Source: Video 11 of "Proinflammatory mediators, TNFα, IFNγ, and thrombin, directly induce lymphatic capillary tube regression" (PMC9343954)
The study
The authors culture human dermal lymphatic endothelial cells (LECs) in three-dimensional collagen or fibrin gels, in serum-free medium with defined growth factors, and test how inflammatory mediators and drug combinations affect the cell networks.

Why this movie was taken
It is one of a set of fibrin-gel movies comparing treatments. LECs were first cultured for 48 h in fibrin with the growth factors and FIST, a four-drug mix (forskolin, IBMX, SB239063, tubacin). This movie covers 48-72 h of culture, with FIST still present plus TNFα (10 ng/ml), IFNγ (10 ng/ml) and thrombin (1 µg/ml). The companion control has FIST without these three mediators. Single panel, greyscale; the frames look like transmitted light, and no fluorescent marker is described. 10x objective, one image every 10 min, played at 12 frames/s. No scale bar or clock is visible in the frames supplied.

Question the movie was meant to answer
What, if anything, happens to the LEC networks in fibrin over 24 h with the three mediators present?

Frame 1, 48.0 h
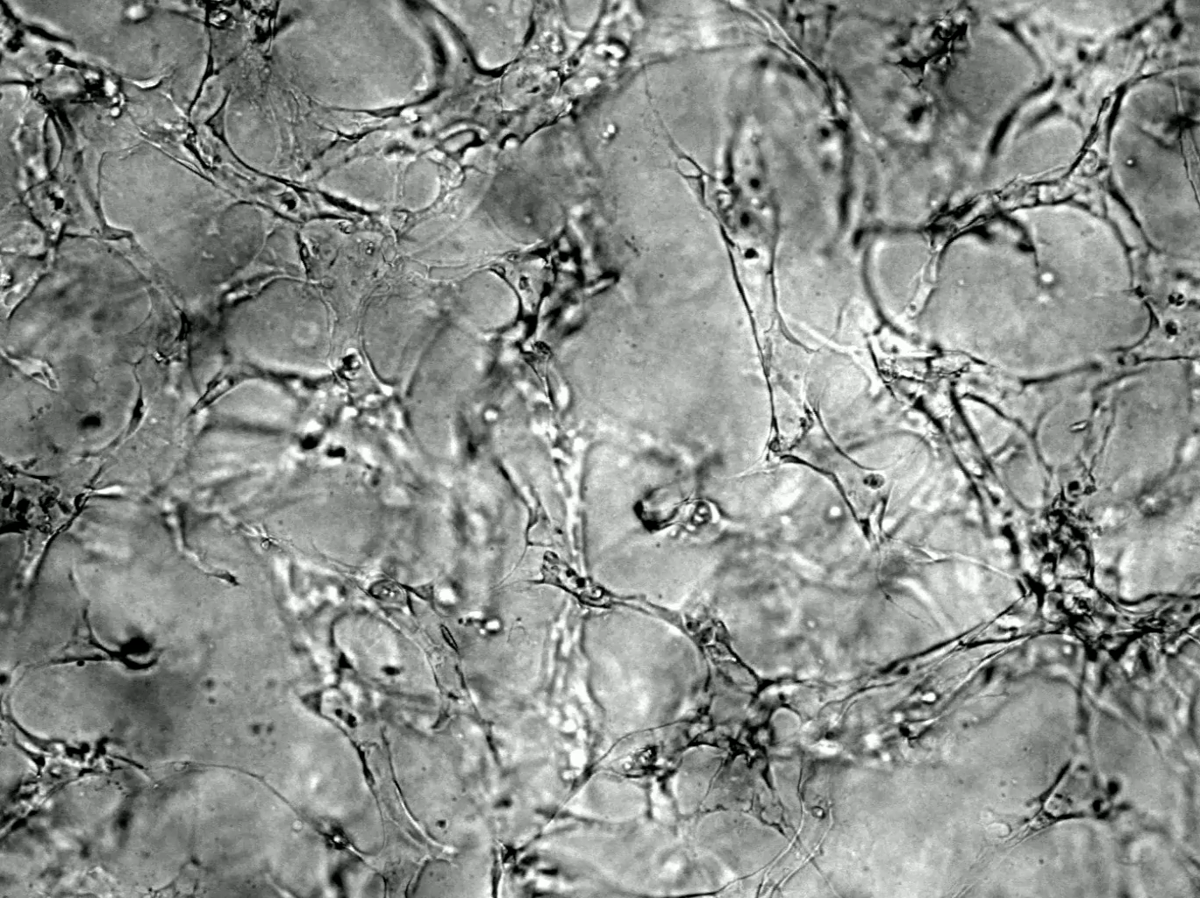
Human dermal lymphatic endothelial cells have spent two days in fibrin assembling into a connected three-dimensional network. Cords several cells thick meet at dense junctions and enclose open, cell-free meshes of gel, while thinner processes bridge neighbouring cords or end in the matrix. Some cords have two parallel edges, which could be the walls of a tube or simply aligned cells; transmitted light cannot prove a lumen. Many branches lie out of focus, as expected of a network spread through the gel's depth.

Such networks persist only while cells stay adherent to each other and to fibrin, balancing actomyosin pull against anchorage and limiting fibrin breakdown. FIST should support this: forskolin and IBMX raise cAMP, which generally strengthens endothelial junctions and restrains Rho, SB239063 blocks p38, and tubacin inhibits HDAC6, favouring acetylated microtubules.

The mediators now push against that state. In other endothelia TNFα drives NF-κB signalling, IFNγ activates STAT1 and can add to TNF's toxicity, and thrombin acts through PAR1 to raise RhoA-driven contraction. At this starting point the network is largely continuous and its cords extended. A few compact dark, rounded bodies within and beside them are probably dead or rounded cells, predating any visible response.

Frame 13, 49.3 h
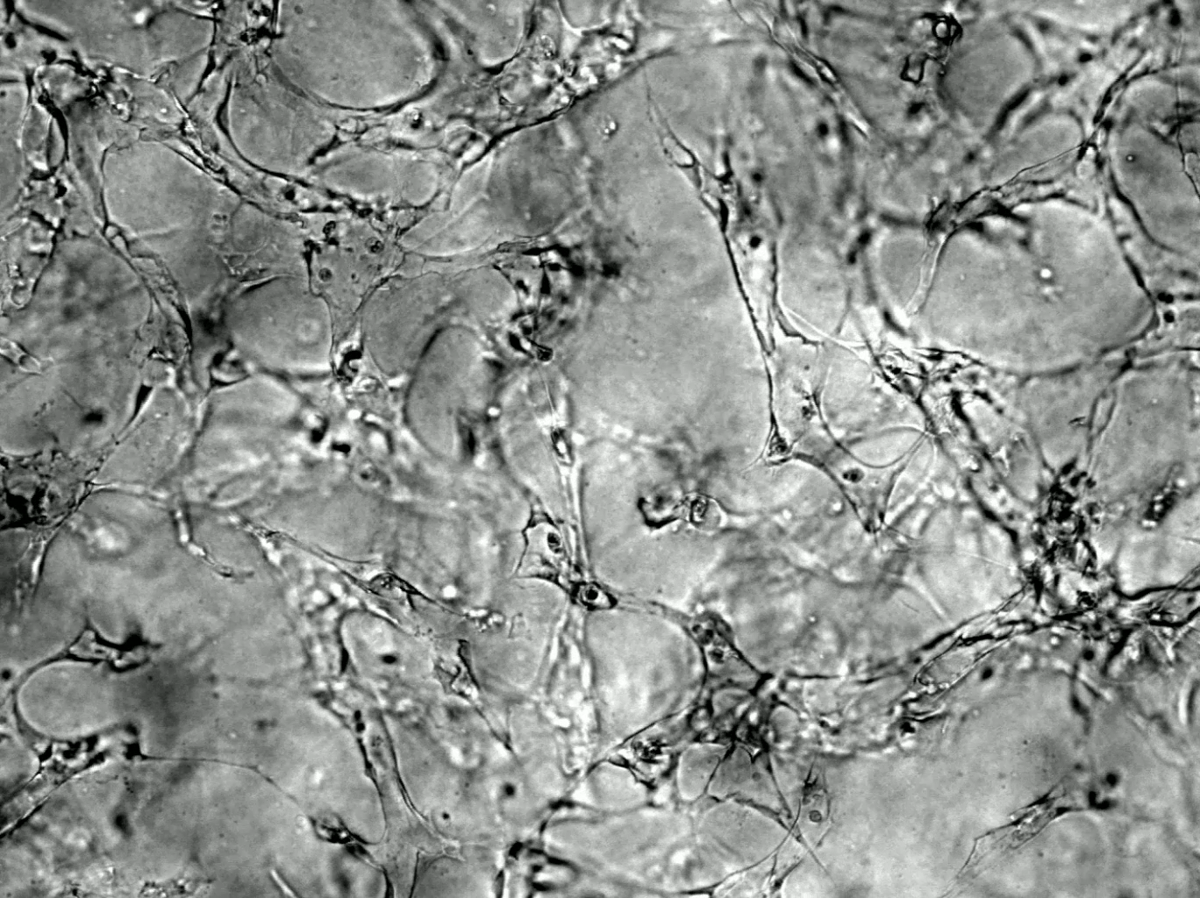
The LEC network holds its architecture through the first 80 minutes while individual cells keep remodelling within it. The dense junctions stay in place and the major cords still span between them, so tension and anchorage remain roughly balanced. Single cells are livelier. Below the large junction, a branched cell draws out into a spindle. Across the network, a compact dark cell at a cord end loses its rounded look and shows short processes. Near the junction, a triangular cell stretches a taut edge toward the neighbouring cord. These are probably routine actin-driven protrusion and retraction. A slight focus shift makes some cords look newly sharp or faded, so I would not count them as gained or lost.

In endothelial monolayers thrombin usually provokes contraction within minutes to an hour. No network-wide retraction appears here, perhaps because FIST's cAMP drugs restrain Rho, although small junctional gaps would be invisible. TNFα and IFNγ effects requiring new transcription may need hours more.

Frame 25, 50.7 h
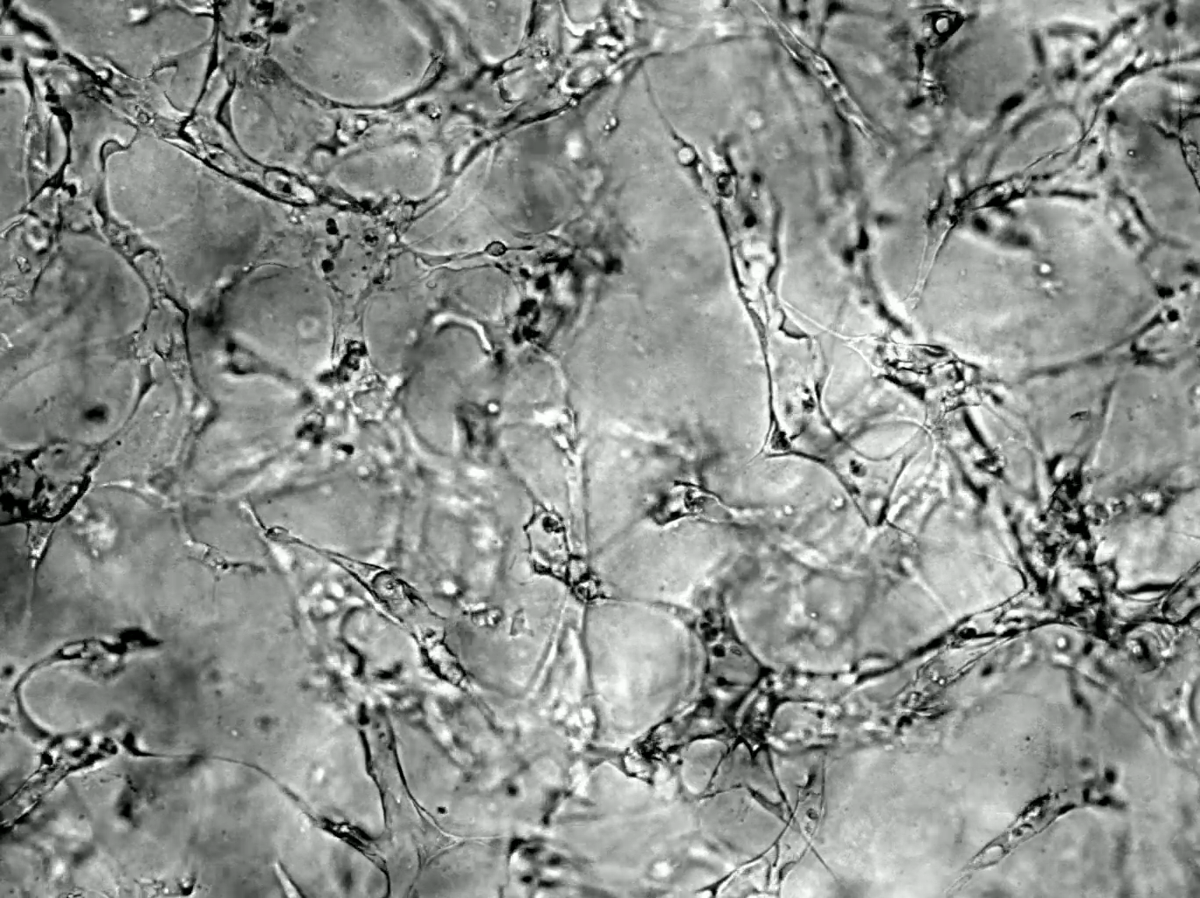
The LEC network keeps its framework, but some cords now look leaner and more condensed, a possible early sign that contractile tension is gaining on cell spreading. Between the two large junctions on the lower side, a broad cord whose cells had distinct outlines narrows along its upper edge into a darker, straighter strand, gradually over the interval. The junctions it joins barely move, so its ends remain anchored and the cells probably redistribute along the cord. A webbed cell beside the midline cord gives up some of its spread outline and becomes more lumpy.

Remodelling still runs both ways: two neighbouring cells on the lower left come to lie nearly end to end as a chain, so rearrangement is not purely loss. Small rounded swellings stand out on some processes, possibly retracting cytoplasm or blebs, though focus affects their visibility.

RhoA-driven actomyosin tension from thrombin could explain the thinning, as could ordinary cell movement; without the control I cannot separate them. Widespread detachment, death or fibrin breakdown is not evident.

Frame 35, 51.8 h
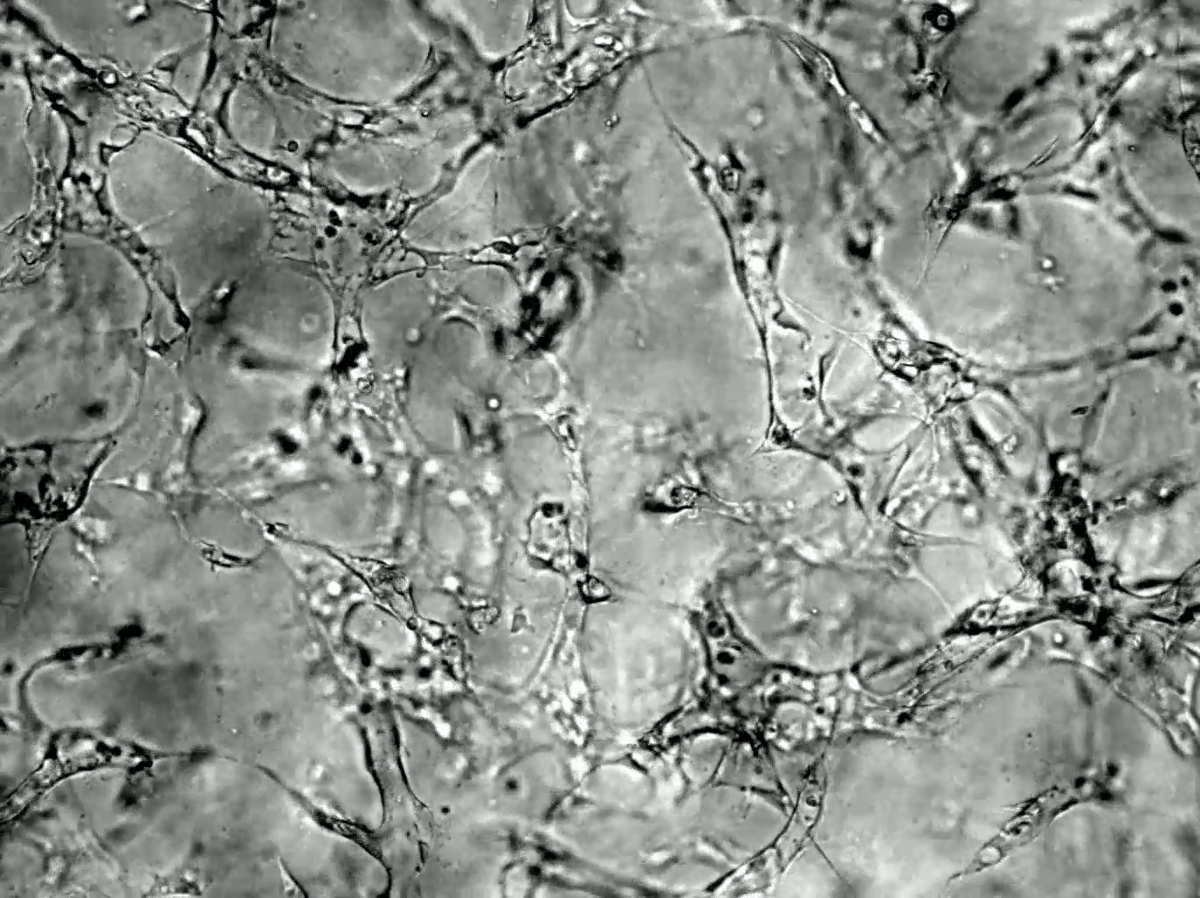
Individual LECs are losing their stretched shapes while the network's main junctions hold, so any weakening is still local. The end-to-end chain noted earlier changes most: its lower cell keeps its spindle shape for most of the hour, then shortens into a lumpy, irregular body by 51.8 h. The webbed cell beside the midline cord gradually pulls in its spiky edges and becomes smoother and rounder. Both suggest lost protrusions or adhesions under actomyosin tension, perhaps from thrombin signalling, though normal motility or early injury could look the same.

Below the lower central junction, another LEC appears as a thicker, elongated process, so cells can still extend. The lower cord I called condensed now shows separate strands, which weakens my reading of steady contractile thinning.

On the left, a descending cord looks interrupted, but a late focus change makes a true break uncertain. Widespread death or collapse is not evident.

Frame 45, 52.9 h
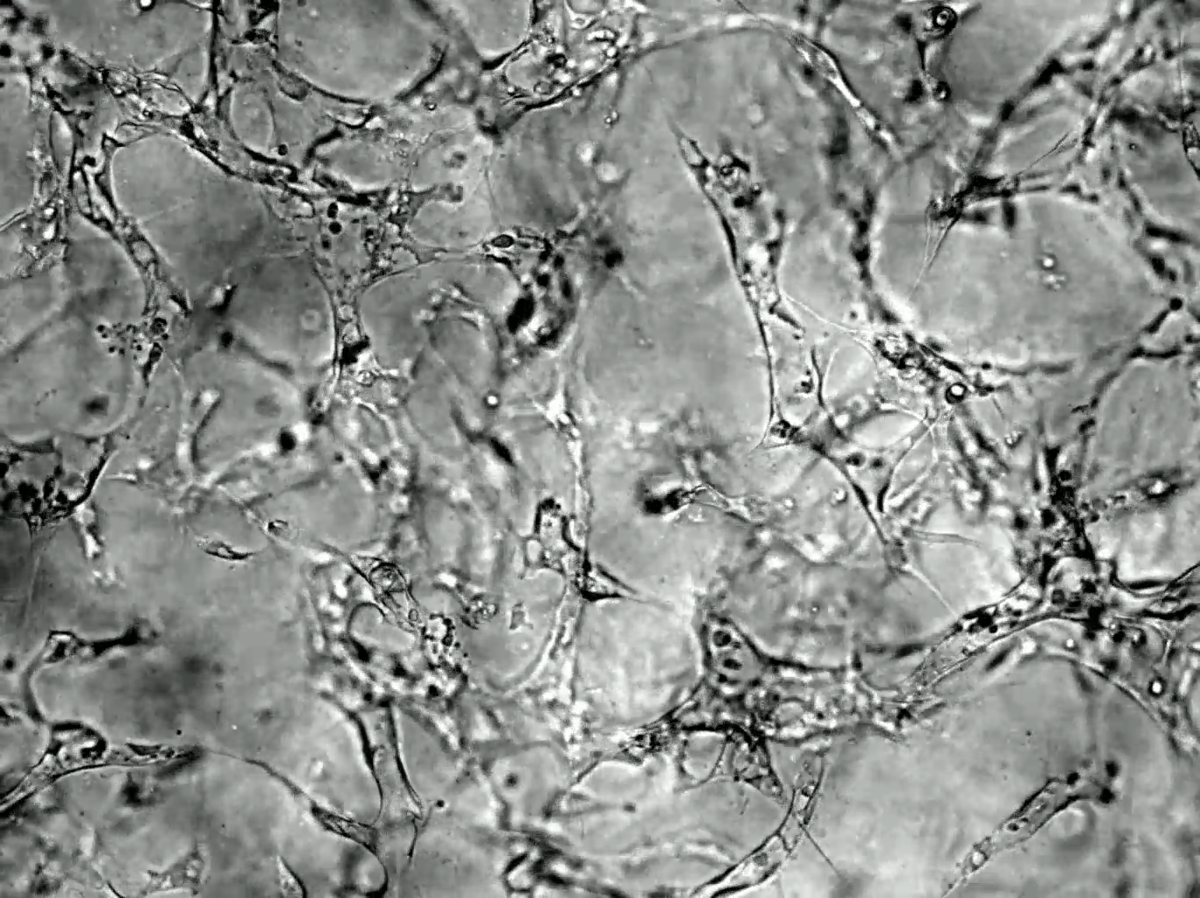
Some LECs are now dying within a network that still mostly stands. A cell at the lower end of the descending left cord breaks into a cluster of small, round, dark bodies from about 52.4 h. The lower cell of the end-to-end chain does the same, turning from a lumpy body into a tight cluster of beads. Such blebbing and fragmentation within an hour look like apoptosis, so the earlier shortening of that chain cell was probably early death, not ordinary motility. In other cells, caspase-activated ROCK1 drives such blebbing. TNFα with IFNγ is a plausible trigger, but no caspase marker is shown.

Connections fail too. The diagonal cord above the upper-left junction loses its far attachment and is left as a short, blunt stub, and a fine process atop the tall central cord disappears. Pulling by neighbours, perhaps raised by thrombin, could break weakened links. Yet a cell on the midline cord extends a pointed process, so many LECs remain active.

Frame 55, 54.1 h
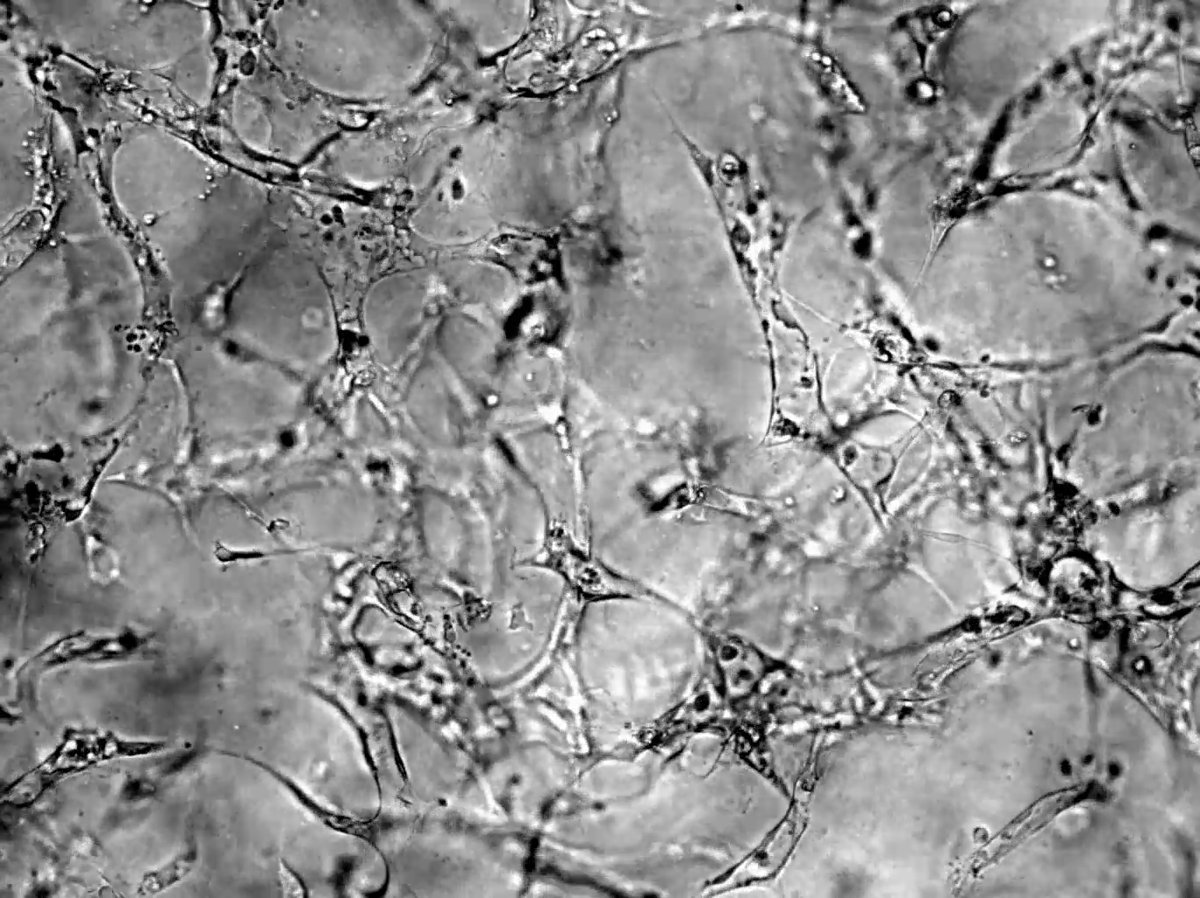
The LEC network is losing links and building new ones at the same time, so the living cells are still rearranging while the damage spreads. The midline cell's pointed process lengthens until it appears to meet the lower central junction. As it does so, the webbed neighbour draws down into the same cell cluster, which becomes a compact star. To the left, a small spindle cell becomes joined to the nearby cell mass by a long, thin strand. Both changes require protrusion and grip on fibrin, so the mediators have not shut these functions down.

Elsewhere cords are pulling back. The descending tip of the arching upper cord shortens into a blunt, beaded end, and the upper-left stub retracts further, leaving dark bodies behind in the gel. This fits lost anchorage under actomyosin tension, perhaps with cell death. At the lower right, several round bodies now sit apart from the end of a slender cord. Similar bodies lay beside that cell at 48 h, so it has more likely slimmed and drawn away from old debris than shed fresh fragments.

A clear, round space stands out in the large right junction; it could be a vacuole, a swollen cell or a lumen.

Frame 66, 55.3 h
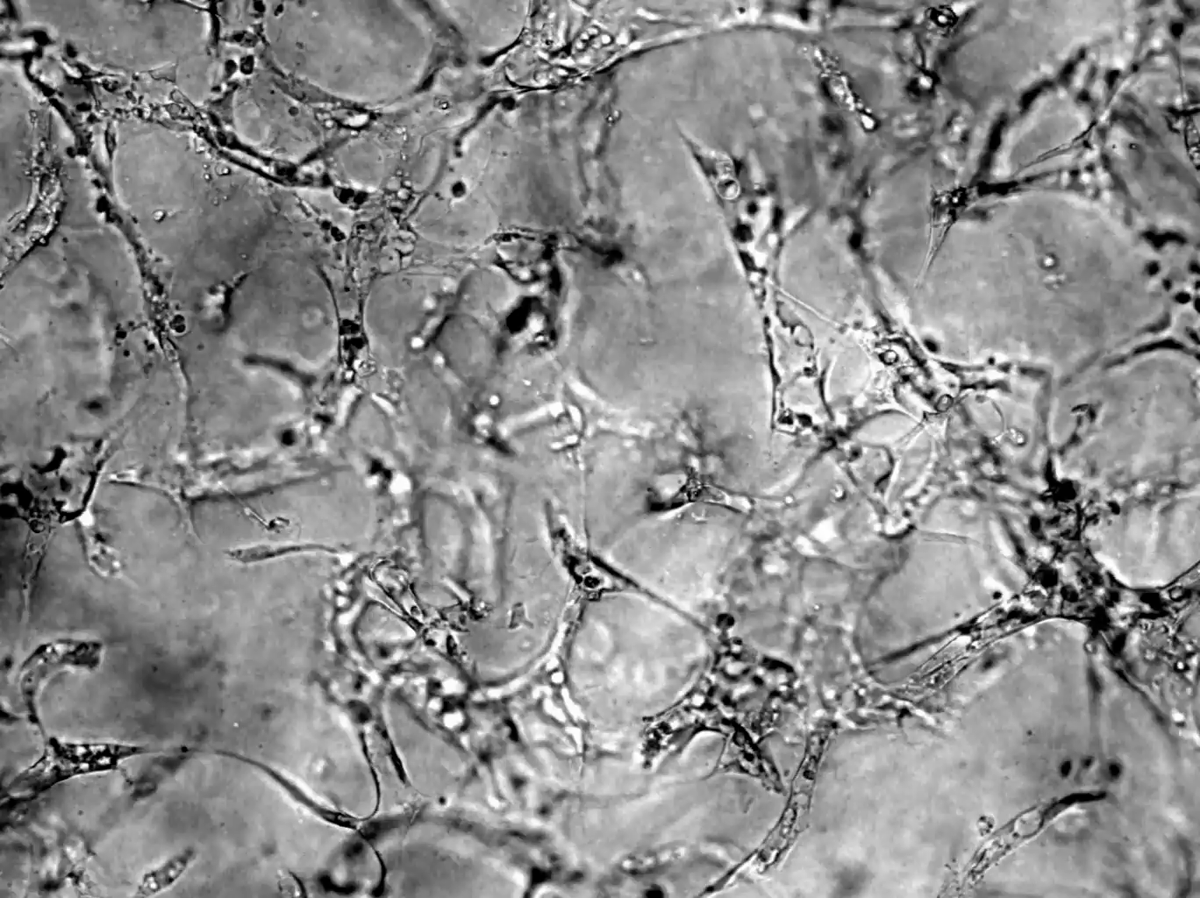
The network is now losing load-bearing links and condensing at its junctions, as if contraction is beating anchorage. A long cord from the right-hand cell cluster parts mid-span between about 54.3 and 54.7 h, and its far half later bends down toward a neighbouring strand. Over the same period a fine tether from the central cell sheet to the lower cord disappears. Such quick parting suggests a weakened junction or dying cell giving way under tension.

The clear space in the large right junction shrinks in steps from about 54.5 h and is gone by about 55.0 h, leaving dense, dark cells. Half an hour of progressive shrinkage fits a fluid-filled vacuole or lumen emptying as the surrounding cells close in, though a focus change could contribute.

The lower central junction shrinks into a knobbly mass of round bodies, probably a mix of contraction and cell death. The midline cell stays anchored to it by a taut strand, while the cord above thins to a thread. On the left, a spindle cell shortens and an extended process curls into a hook. Surviving cells still pull, but I see little new extension.

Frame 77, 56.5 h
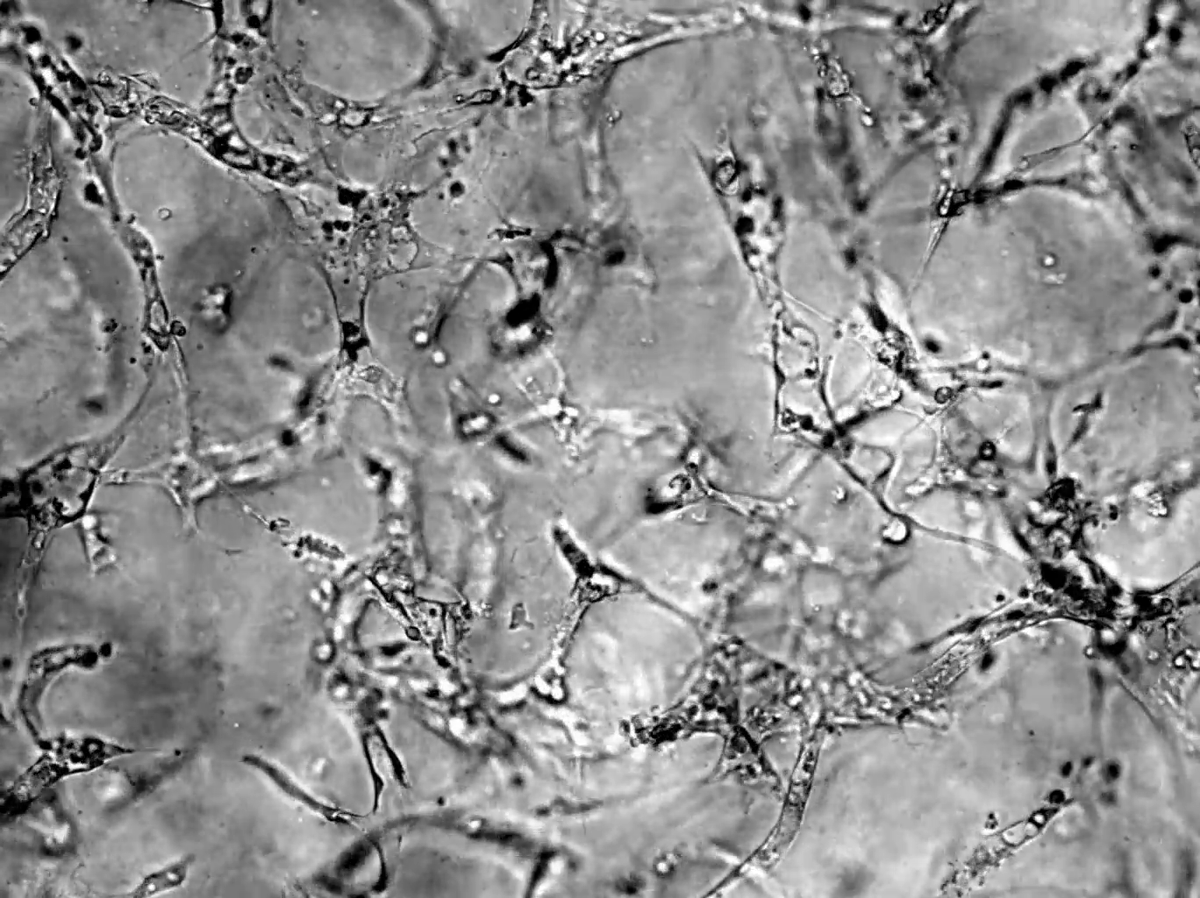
LECs are now dying one by one while survivors still build connections, so the network is breaking up cell by cell rather than collapsing at once. The spindle cell on the left, beside the central-left cell mass, keeps its smooth outline until about 56.1 h, then becomes a row of beads within 10-20 minutes. Such abrupt fragmentation again fits apoptosis, plausibly driven by TNFα with IFNγ. The slender cell at the lower right draws in its long, smooth tip and becomes lumpy, with large clear vacuole-like spaces in its body. That could be early death, but a stressed or merely retracting cell would look the same.

Links are still failing: the long strand between the lower-left cell and its neighbour thins and parts, and the ends are left well separated, as if tension had been released.

Yet a process extends steadily from a cord beside a bright, round body toward the large right junction, appearing to reach it by 56.5 h. That needs actin-driven protrusion and fibrin adhesion, so some survivors still have both. The cell sheet left of this junction looks increasingly beaded, though it is partly out of focus.

